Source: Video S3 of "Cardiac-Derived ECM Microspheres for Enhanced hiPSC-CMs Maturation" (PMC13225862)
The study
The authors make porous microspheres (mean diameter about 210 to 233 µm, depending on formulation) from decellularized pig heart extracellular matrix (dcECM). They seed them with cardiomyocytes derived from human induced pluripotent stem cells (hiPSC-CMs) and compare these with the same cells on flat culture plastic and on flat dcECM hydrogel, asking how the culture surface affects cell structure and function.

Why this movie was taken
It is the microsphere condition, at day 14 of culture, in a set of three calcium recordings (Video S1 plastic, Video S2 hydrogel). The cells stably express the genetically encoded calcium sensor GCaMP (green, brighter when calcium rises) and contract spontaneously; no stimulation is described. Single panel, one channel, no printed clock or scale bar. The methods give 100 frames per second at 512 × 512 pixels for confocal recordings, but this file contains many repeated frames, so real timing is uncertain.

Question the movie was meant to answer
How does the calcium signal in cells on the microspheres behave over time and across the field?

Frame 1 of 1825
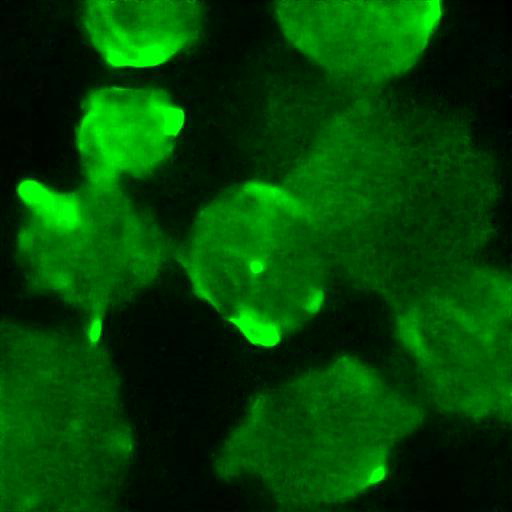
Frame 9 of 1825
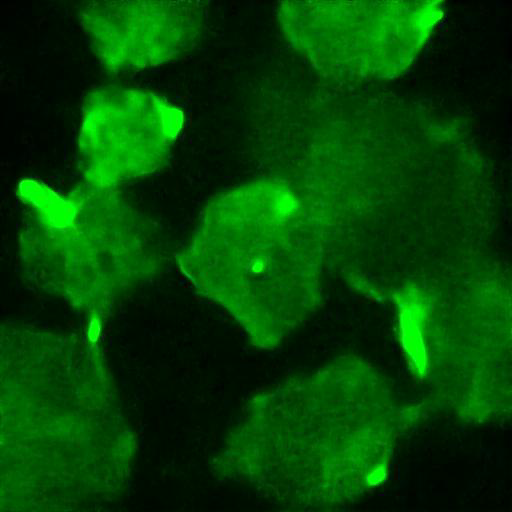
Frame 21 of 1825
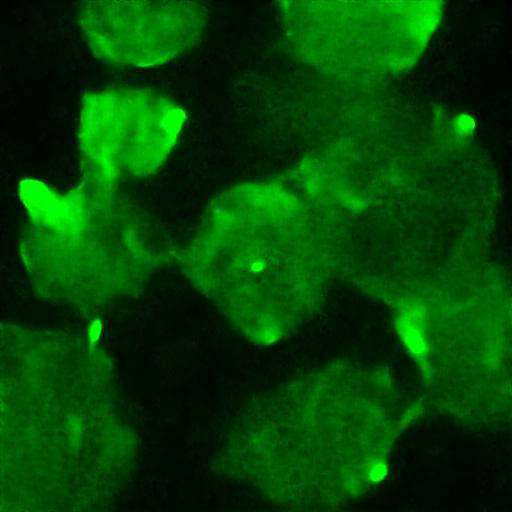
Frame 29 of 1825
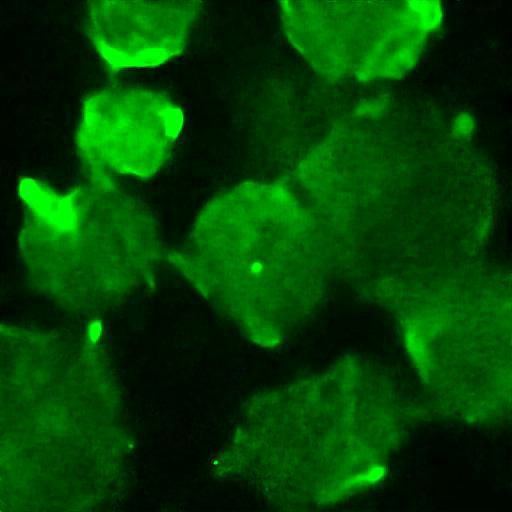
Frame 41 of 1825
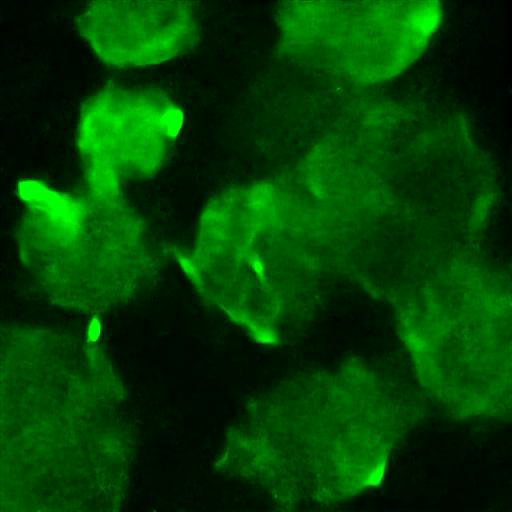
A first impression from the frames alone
Neighbouring matrix beads behave as separate pacemakers with three different, sustained rates. Seen: 60 beats in the crescent, 46 in the right-hand edge and 33 in the cap, with drifting relative phase and no rise common to the field. The kymograph confirms about 46 beats of the right-hand edge. Established: cardiac clusters in contact can come to beat in step if gap junctions form between them. Inference: at day 14 the visible contacts between these beads carry little or no excitation, so the preparation is a set of small units, each coupled only within itself. A field-averaged calcium trace would hide this.

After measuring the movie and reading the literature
Patches of beating heart cells keep separate time
In this one field of heart-matrix beads only a few small patches of cells beat, and the four clearest keep their own rates without locking together, though two of their six pairings hint at a weak influence and detached patches on flat plastic and gel behave the same way.

What speaks against full independence comes first. Among the four clear patches, circular-shift tests find a weak one-way phase preference in 2 of 6 pairs (cap on crescent p=0.002, blob on cap p=0.021). Shuffled-interval tests find none, and the reverse directions are not significant. Pacing and contact staining, which would settle coupling, cannot be done on this file.

The observation itself is confirmed. Two counting methods give 60, 46 and 33 beats for the crescent, right-hand band and lower cap, and the rates hold through both halves. S1 and S2 match their published traces at 15 frames per second; if S3 shares that clock, the rates are about 30, 23 and 16 per minute. None of the 6 pairs locks (R at most 0.33), whereas parts of one patch do (R 0.92-1.00). Weak coupling remains possible, as sensitivity varies between pairs.

The interpretation needs narrowing. The bead is not the unit. Rhythmic pixels cover 6.5% of the bright area, and bead bodies only flicker. The lower bead has two unlocked patches, one weak; the central bead has a cap and a weak arc with a different spectral peak; the band follows a seam and may span two beads. Most visible contacts have no visible active tissue, so whether contacts block excitation is untested. The one close approach, cap to stalk, is unlocked across a dim gap.

It is not special to beads. On plastic, 3 of 3 measured rhythmic detached islands run at their own rates, while an island joined to the sheet is locked to it; on flat gel, 2 of 2 detached patches do the same. The simplest account, inferred and about 80% likely, is that joined cells share a rhythm and unjoined cells do not. Later brightfield movies of packed beads move in step, but passive pulling could do that, and they are not calcium.

The passages I read do not report separate rhythms; the paper says 'synchronized' and 'higher-frequency'. Its one microsphere trace has 32 beats in 60 s, nearest in rate and regularity to the fastest of the three patches, but its intervals do not match beat by beat, so its region is unidentified. With nearly two-fold rate differences in one field, a single-region frequency comparison is fragile.

Independent beating of unjoined cardiac units is known: two spheroids at 0.86 and 1.54 Hz synchronized only under a shared load (PMC8313529). This is one field, and a new case of a known kind, useful mainly as a caution about choice of region.

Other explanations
1. Active cells meet at bead contacts but lack gap junctions (first reader): about 10%. For: cap and stalk unlocked. Against: a dim gap separates them, and other contacts show no active tissue.
2. Weak coupling (electrical, mechanical or shared medium) that shifts phase without locking: about 20%, compatible with the best explanation. For: cap on crescent p=0.002, blob on cap p=0.021, phases similar in both halves. Against: reverse tests p=0.86 and 0.09, shuffled-interval tests p=0.057 and 0.19, 12 tests made.
3. One source with conduction block (1:2, 2:3 and so on): about 3%. Among the four clear patches 0 of 6 pairs show n:m locking (p>=0.057).
4. Aliasing, repeated frames or denoising: under 2%; intervals span 7-14 samples and bead-body flicker is white in time.
5. Motion through focus instead of calcium: under 5% for the main patches; sharp rises in place, and it would still report separate beating.

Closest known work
Nearest: PMC8313529 (opened, passages): two non-touching cardiac spheroids beat independently at 0.86 and 1.54 Hz, one overtaking the other in phase, and synchronize under a shared mechanical load; it also reviews synchronization by direct contact. Same: independent rates in neighbouring cardiac units. Differs: solid spheroids, contraction readout. Left as new here: only the setting (calcium, day-14 dcECM beads, patches smaller than a bead).
PMC8178324 (opened, passages): isolated hES cardiomyocytes vary widely in interval and share one when clustered.
PMC7854667 (opened, passages): fused iPSC cardiac spheroids have synchronized calcium; scarred ones show sporadic islands of flux.
PMC11348074 (opened, passages): iPSC-CM on microcarriers, faster calcium kinetics; no bead-to-bead phase analysis in the passages read.
PMC517946 (abstract only): independently beating myocytes joined through microchannels.

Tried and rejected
N:m locking. Field-wide rise. A bead-specific effect, since flat controls do the same. Identifying the Fig 4C trace beat by beat. Onset-triggered map of the groove patch, n=4, too noisy. My first statement that no phase preference exists: withdrawn for 2 of 6 pairs after circular-shift tests.

